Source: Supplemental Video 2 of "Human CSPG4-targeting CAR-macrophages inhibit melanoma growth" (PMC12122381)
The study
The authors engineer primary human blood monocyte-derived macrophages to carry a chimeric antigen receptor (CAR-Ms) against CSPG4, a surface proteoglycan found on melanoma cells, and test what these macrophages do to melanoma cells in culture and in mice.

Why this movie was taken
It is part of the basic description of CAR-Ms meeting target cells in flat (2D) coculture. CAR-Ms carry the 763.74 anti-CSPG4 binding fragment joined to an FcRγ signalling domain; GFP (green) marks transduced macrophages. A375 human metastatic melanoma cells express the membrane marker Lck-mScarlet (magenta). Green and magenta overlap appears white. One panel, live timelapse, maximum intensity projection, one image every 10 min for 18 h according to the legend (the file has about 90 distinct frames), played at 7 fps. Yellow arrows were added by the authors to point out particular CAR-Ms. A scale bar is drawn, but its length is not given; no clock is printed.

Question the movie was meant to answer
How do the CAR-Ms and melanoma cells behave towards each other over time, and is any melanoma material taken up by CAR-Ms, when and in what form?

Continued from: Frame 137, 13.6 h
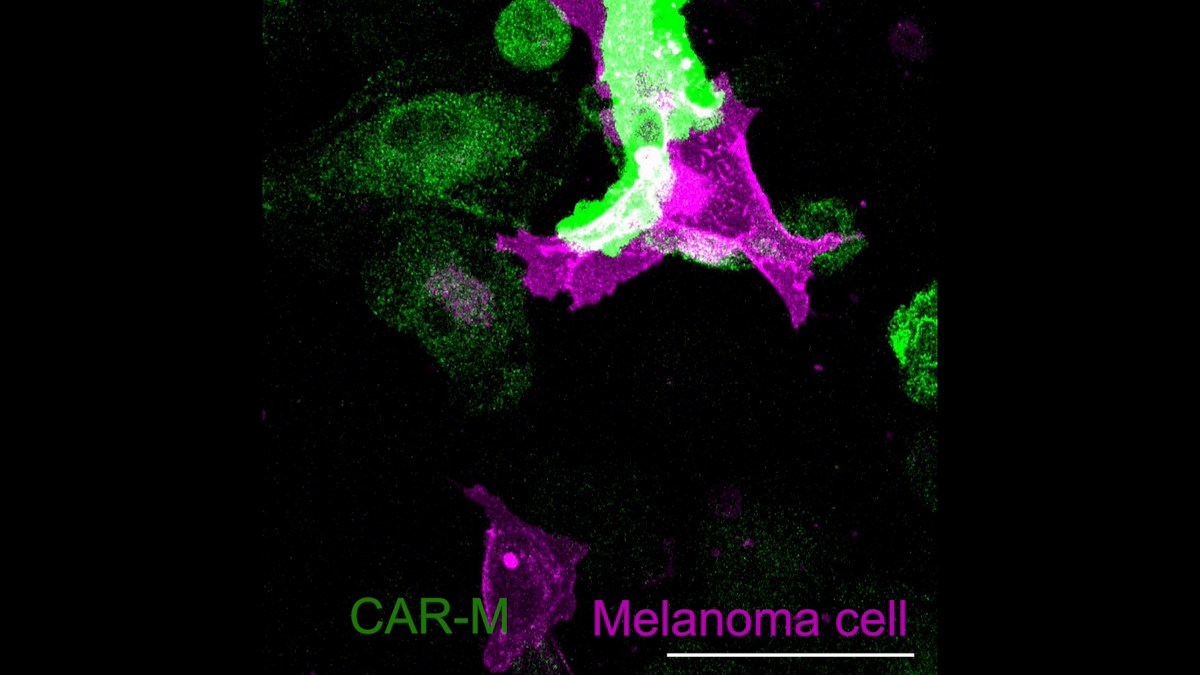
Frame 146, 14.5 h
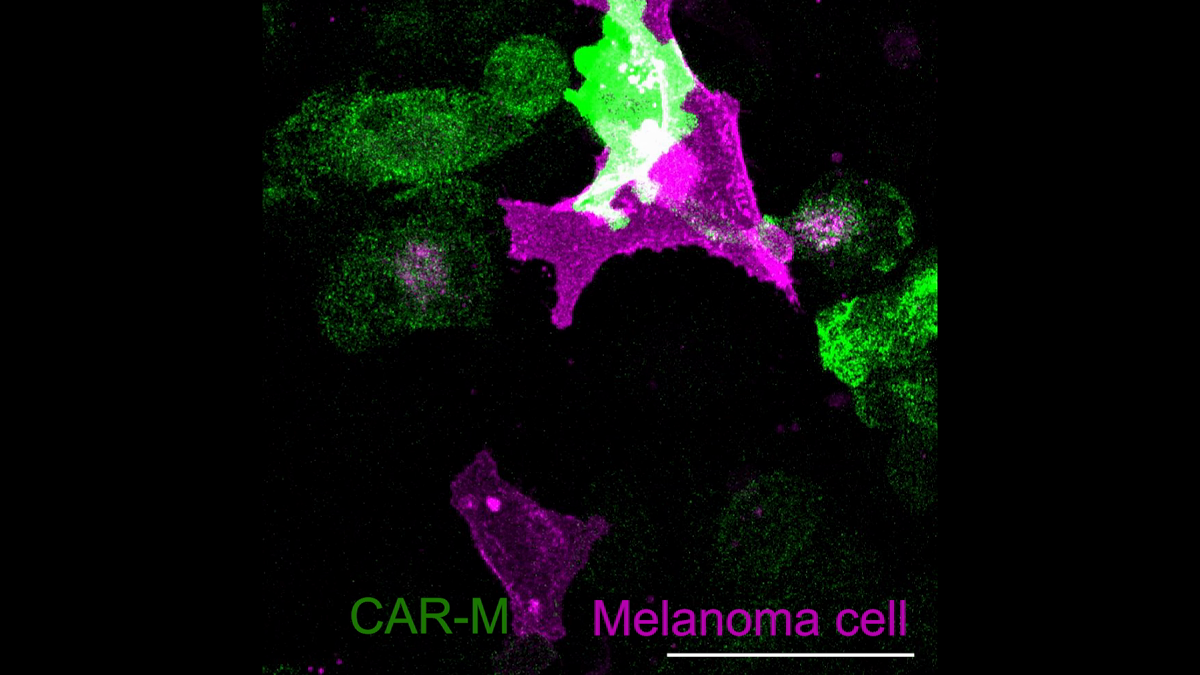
The third CAR-M crawls out past the living target carrying its meal with it, which is strong evidence that this mScarlet is inside the macrophage. Its haze slides along the target's lower margin until 14.0 h, emerges beyond it by 14.2 h and sits centrally in the cell by 14.5 h, clear of the target's body, with a thin tail still overlapping the margin. The haze is much brighter than the faint one it arrived with, so part of this cargo was probably taken from this target.

The strongly GFP-expressing CAR-M probes rather than engulfs. It forks into lobes along the target's arm by 13.9-14.0 h, then withdraws most of them by 14.5 h. From 14.0 h discrete mScarlet-positive puncta gather deep in its body, away from the arm, and stand out in the mScarlet signal alone, so they are probably endosomes holding bitten membrane. A larger mScarlet body, probably the earlier vesicle, stays near the target's perinuclear pool.

The target reoccupies the vacated arm with a broad lamella, so it remains alive and motile. The first CAR-M still abuts a tip of it until 14.2 h and lies clear by 14.5 h, rounding up with its haze intact. Another bright, ruffled CAR-M approaches without touching the target.

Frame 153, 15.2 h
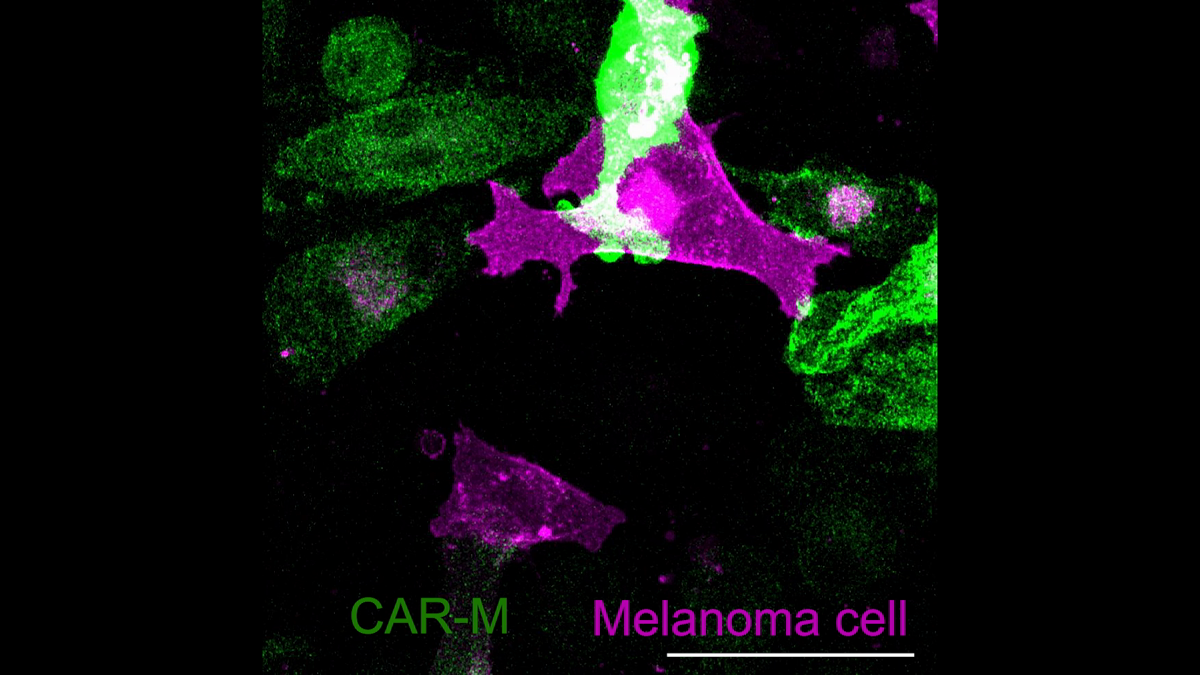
The strongly GFP-expressing CAR-M has switched from probing back to advancing across the living target. It first withdraws its side branch to a thread by 14.6 h, then drives a narrow protrusion past the perinuclear membrane pool. That protrusion reaches the lower margin by 15.0 h and spreads there by 15.2 h, with rounded GFP-positive lobes poking beyond the edge. CAR-CSPG4 adhesion and actin assembly probably power this; it lies over or under the target without enclosing it. Coarser mScarlet-bright bodies fill its cell body, perhaps merging endosomes of bitten membrane, but it still overlaps the target's arm.

The third CAR-M slides its tail off the target's face by 14.9-15.0 h and keeps only a contact along its edge. Its mScarlet puncta condense into a compact central spot, strengthening the case for internalised material being sorted into endolysosomes. The ruffled CAR-M touches a target tip by 15.0 h, leaving a small overlap patch.

The first CAR-M spreads and crawls away with its haze. Below, a dim mScarlet-bearing CAR-M underlies or abuts the lower melanoma cell, which stays spread.

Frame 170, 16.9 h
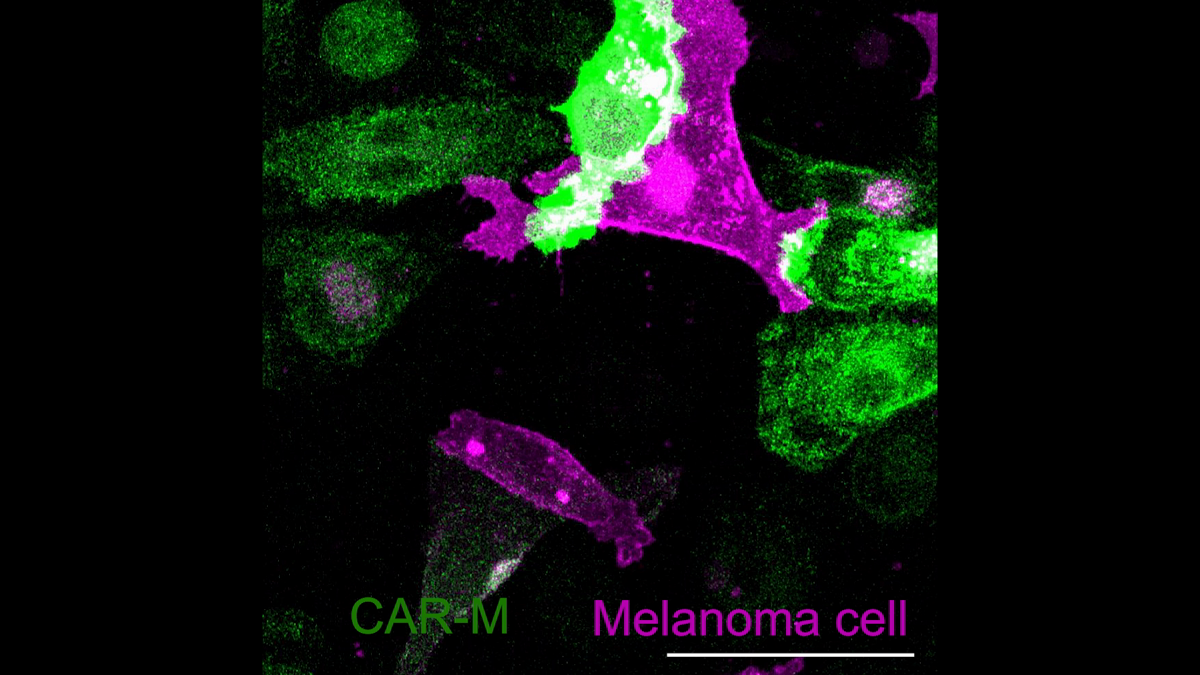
A new CAR-M is tightening its grip on the living target while the strongly GFP-expressing one slides aside. The ruffled CAR-M's single contact becomes several small ones by 15.3 h. By 16.9 h a blunt GFP front fills the notch in the target's tip behind a curved mScarlet-overlap rim, probably CAR-driven actin pushing at the contact. It has not enclosed the tip. What looked like one ruffled cell now resolves into two CAR-Ms, the upper one in contact and carrying a bright mScarlet mass. The image is held from 15.3 to 16.8 h and the cells change more across it than between neighbouring images, so images may be missing and this step cannot be timed.

The strongly GFP-expressing CAR-M narrows around the perinuclear pool, then shifts its body off the target's arm but still crosses the forked extension. Its mScarlet puncta cluster beside the nucleus, clear of the target, which strengthens the case for internalised membrane. The target refills its arm and stays spread.

The haze-bearing CAR-M that the authors arrow keeps its mScarlet without touching melanoma, consistent with stored, endolysosomal cargo. Below, the dim CAR-M fans out beneath or over an elongating melanoma cell, its own mScarlet spot lying clear of it.

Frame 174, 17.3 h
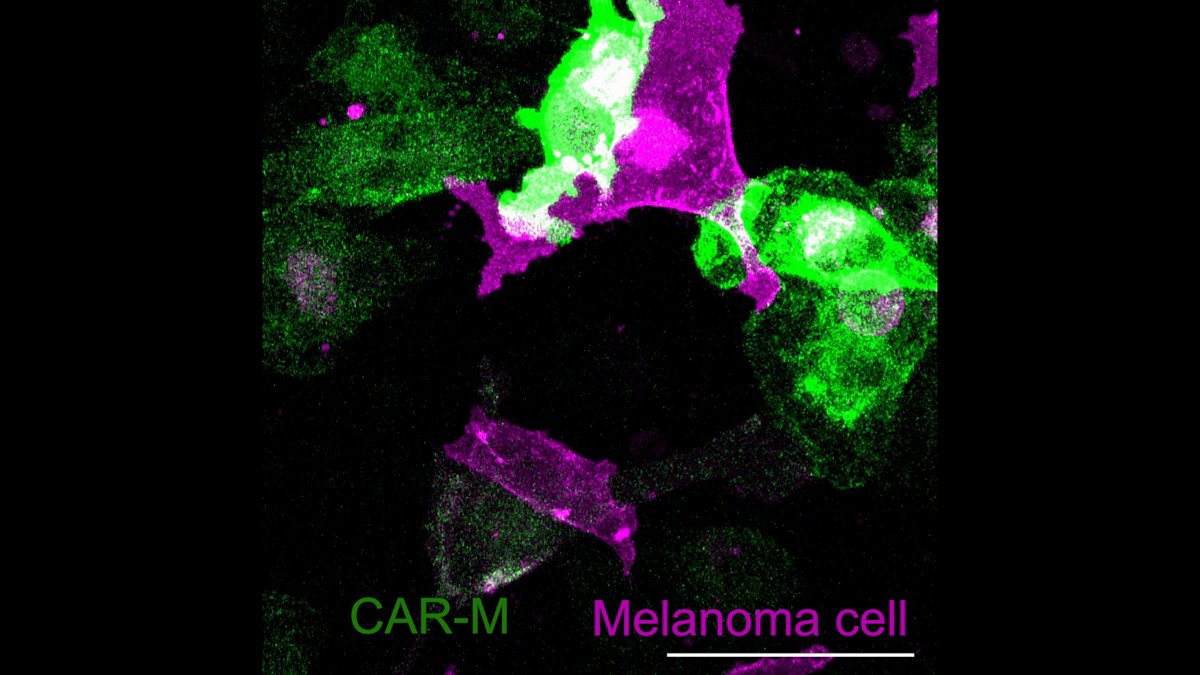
The CAR-M at the target's tip has gone from pressing on one side to straddling the extension, the closest this contact has come to a pincer. Its GFP front crosses the neck by 17.0 h, shows beyond the far edge, and swells there into a rounded lobe by 17.3 h. GFP-mScarlet overlap spans the thinned neck, so CAR-CSPG4 adhesion and actin are probably pushing a sheet over or under it. The distal end narrows by 17.2 h but broadens again by 17.3 h, still attached: it is gripped, not severed. The CAR-M's body follows, bringing a large central mScarlet mass that sits clear of the target, so this is probably cargo from earlier uptake. Small mScarlet puncta also lie between that mass and the neck by 17.2-17.3 h, perhaps new bites. Beside it a large mScarlet-rimmed sphere, too big for any bite seen so far, comes to lie over or under this CAR-M and its neighbour.

The strongly GFP-expressing CAR-M briefly laps the perinuclear pool at 17.0 h, then retreats. Ring-like vesicles near its front by 17.2 h carry mScarlet, favouring endosomes of melanoma membrane over fluid-filled macropinosomes, and its puncta pack into one mass beside the nucleus, consistent with endolysosomal gathering.

The dim lower CAR-M extends a long thin arm past its melanoma neighbour, which stays spread.

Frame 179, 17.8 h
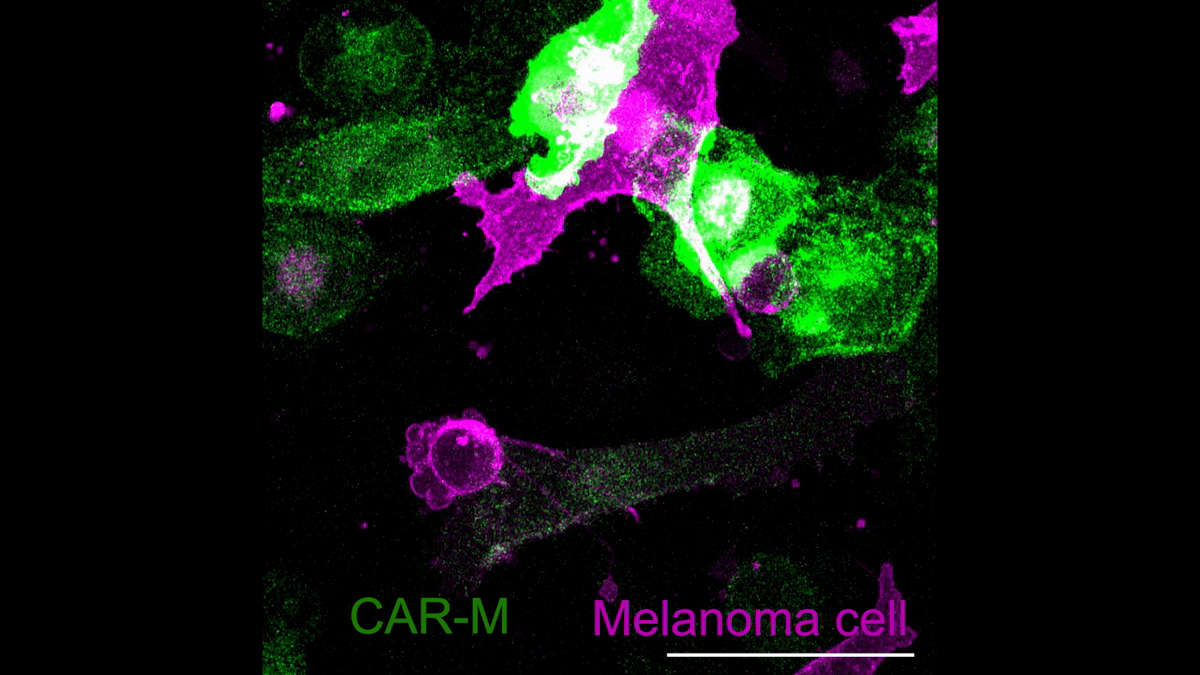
The lower melanoma cell, spread alongside the dim CAR-M since before 16.9 h, abruptly collapses into a ball ringed by large membrane blebs by 17.8 h, leaving retraction fibres. Only small knobs mark its edge at 17.6 h, one image earlier. Strong myosin contraction of the cortex probably drives this, but blebbing alone cannot tell early apoptosis from a reversible bout of contraction or a blebbing division, so it is not evidence of killing. The dim CAR-M swept across one end just beforehand, so contact may have contributed, but it has not engulfed the cell.

The CAR-M straddling the large target broadens on both flanks, and the gripped extension thins to a GFP-mScarlet-overlapped strand by 17.6 h. By 17.8 h its sheet reaches the target's body; the strand remains attached. A GFP crescent from this CAR-M caps the mScarlet-rimmed sphere, whose interior is GFP-poor. It is about as wide as one of the rounded daughters seen at the earlier division, so it is probably a rounded melanoma cell being overlapped or cupped, and a phagosome is less likely.

The strongly GFP-expressing CAR-M withdraws from the fork, which re-spreads.

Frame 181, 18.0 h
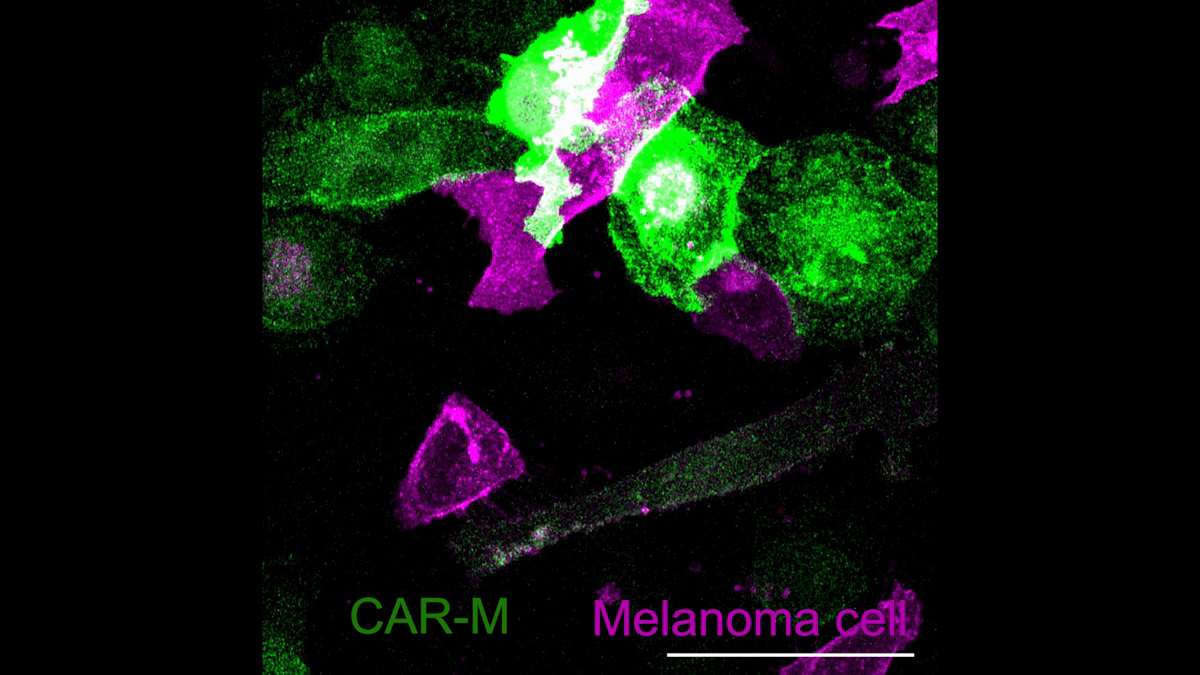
Two rounded melanoma cells prove to be alive, so this interval ends with gripping and probable nibbling, not killing. The blebbing ball by the dim CAR-M re-spreads by 17.9 h and is a flat, angular cell by 18.0 h; the blebs were probably a transient burst of myosin contraction. The mScarlet-rimmed sphere under the GFP crescent shifts outward at 17.9 h and flattens by 18.0 h into a dim melanoma cell with a perinuclear membrane pool. It was therefore a rounded cell being cupped, not digested phagosome cargo.

The straddled strand is reduced to a fine mScarlet thread at 17.9 h and gone by 18.0 h, leaving a straight GFP-mScarlet rim on the target's body. Retraction into the target or severing by the CAR-M are both possible. By 18.0 h, discrete puncta lie between that CAR-M's central mScarlet mass and its two contacts, probably fresh bites, though their direction of travel cannot be seen.

The strongly GFP-expressing CAR-M keeps its packed puncta and drives a jagged protrusion back across the forked extension, whose end has spread into a broad lamella. The first CAR-M, far from this contact, still holds its haze.

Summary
CAR-Ms search for melanoma cells by crawling, grip them reversibly and take small pieces of their membrane. CAR binding to CSPG4 probably signals through FcRγ and Syk to push actin at each contact, though the movie shows no signalling. The first CAR-M crawled without engaging until 2.8 h and held mScarlet puncta one image later. Its mScarlet load rose until about 7.0 h as puncta gathered into a central haze, then stayed level to 18.0 h. Its overlap rim was lost at 9.9 h, returned by 10.0 h and broke up by 13.0 h; it was clear of the target by 14.5 h. Others joined: a second gained small puncta from 10.2 h, a third pressed into the target at 11.3-11.8 h and its haze brightened about threefold by 12.2 h, a strongly GFP-expressing one spread across it from 12.6 h, and another straddled its extension at 17.0-17.6 h. The melanoma cells stayed motile. One divided by 6.5 h, and one that blebbed at 17.8 h re-spread. I saw no confirmed killing or whole-cell phagocytosis. Times are playback times: the image is held up to 1.1 h, then at 3.6-5.1, 8.3-9.8 and 15.3-16.8 h.

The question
CAR-Ms repeatedly approach, hold and release living melanoma cells, which keep migrating. Uptake is well supported. In the first CAR-M, puncta appear at 2.9 h, move inward by 3.6 h and become a haze by 7.0 h. This haze stays in a cell that later leaves the target, and at 14.0-14.5 h the third CAR-M emerges from the target still carrying its own. The form is mostly small membrane pieces, most likely by trogocytosis, from a donor that survives. The strongly GFP-expressing CAR-M also holds a larger ring-rimmed vesicle at 13.2-13.5 h and many mScarlet puncta clear of the target. This fits earlier work: in FcRγ CAR macrophages facing B-cell targets, bites were common and whole-cell engulfment rare, and removing the signalling domain greatly reduced biting [PMC6008046]. No bite is seen detaching, some of the third CAR-M's pieces at 11.8 h may be overlapping membrane, and without control macrophages CAR dependence is untested here.

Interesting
The first CAR-M's haze does not measurably fade from 7.0 to 18.0 h, about nine hours of distinct images. This could mean slow degradation, breakdown balanced by new bites while contact lasted, or a fluorophore that resists lysosomes. Retention is clear; its compartment is a guess. LAMP1 imaging, a pH-sensitive tag and bafilomycin would test it.

The large target stays spread after hours of contact with several CAR-Ms. It may repair its membrane, or lose CSPG4 to nibbling and so escape. Survival to 18.0 h is fairly certain; antigen loss is speculative. Tagged CSPG4, surface staining after coculture and a dye-entry assay would separate these.

The strongly GFP-expressing CAR-M spreads furthest over its target yet never encloses it. Target mechanics may decide this: macrophages nibble antibody-coated targets of low cortical tension and tend to engulf tenser ones [PMC11838726]. A flat, large melanoma cell may also simply be hard to enclose. This is one cell, and GFP may not track surface CAR. Sorting CAR-Ms by surface CAR and offering flat, suspended or stiffened targets would separate these.

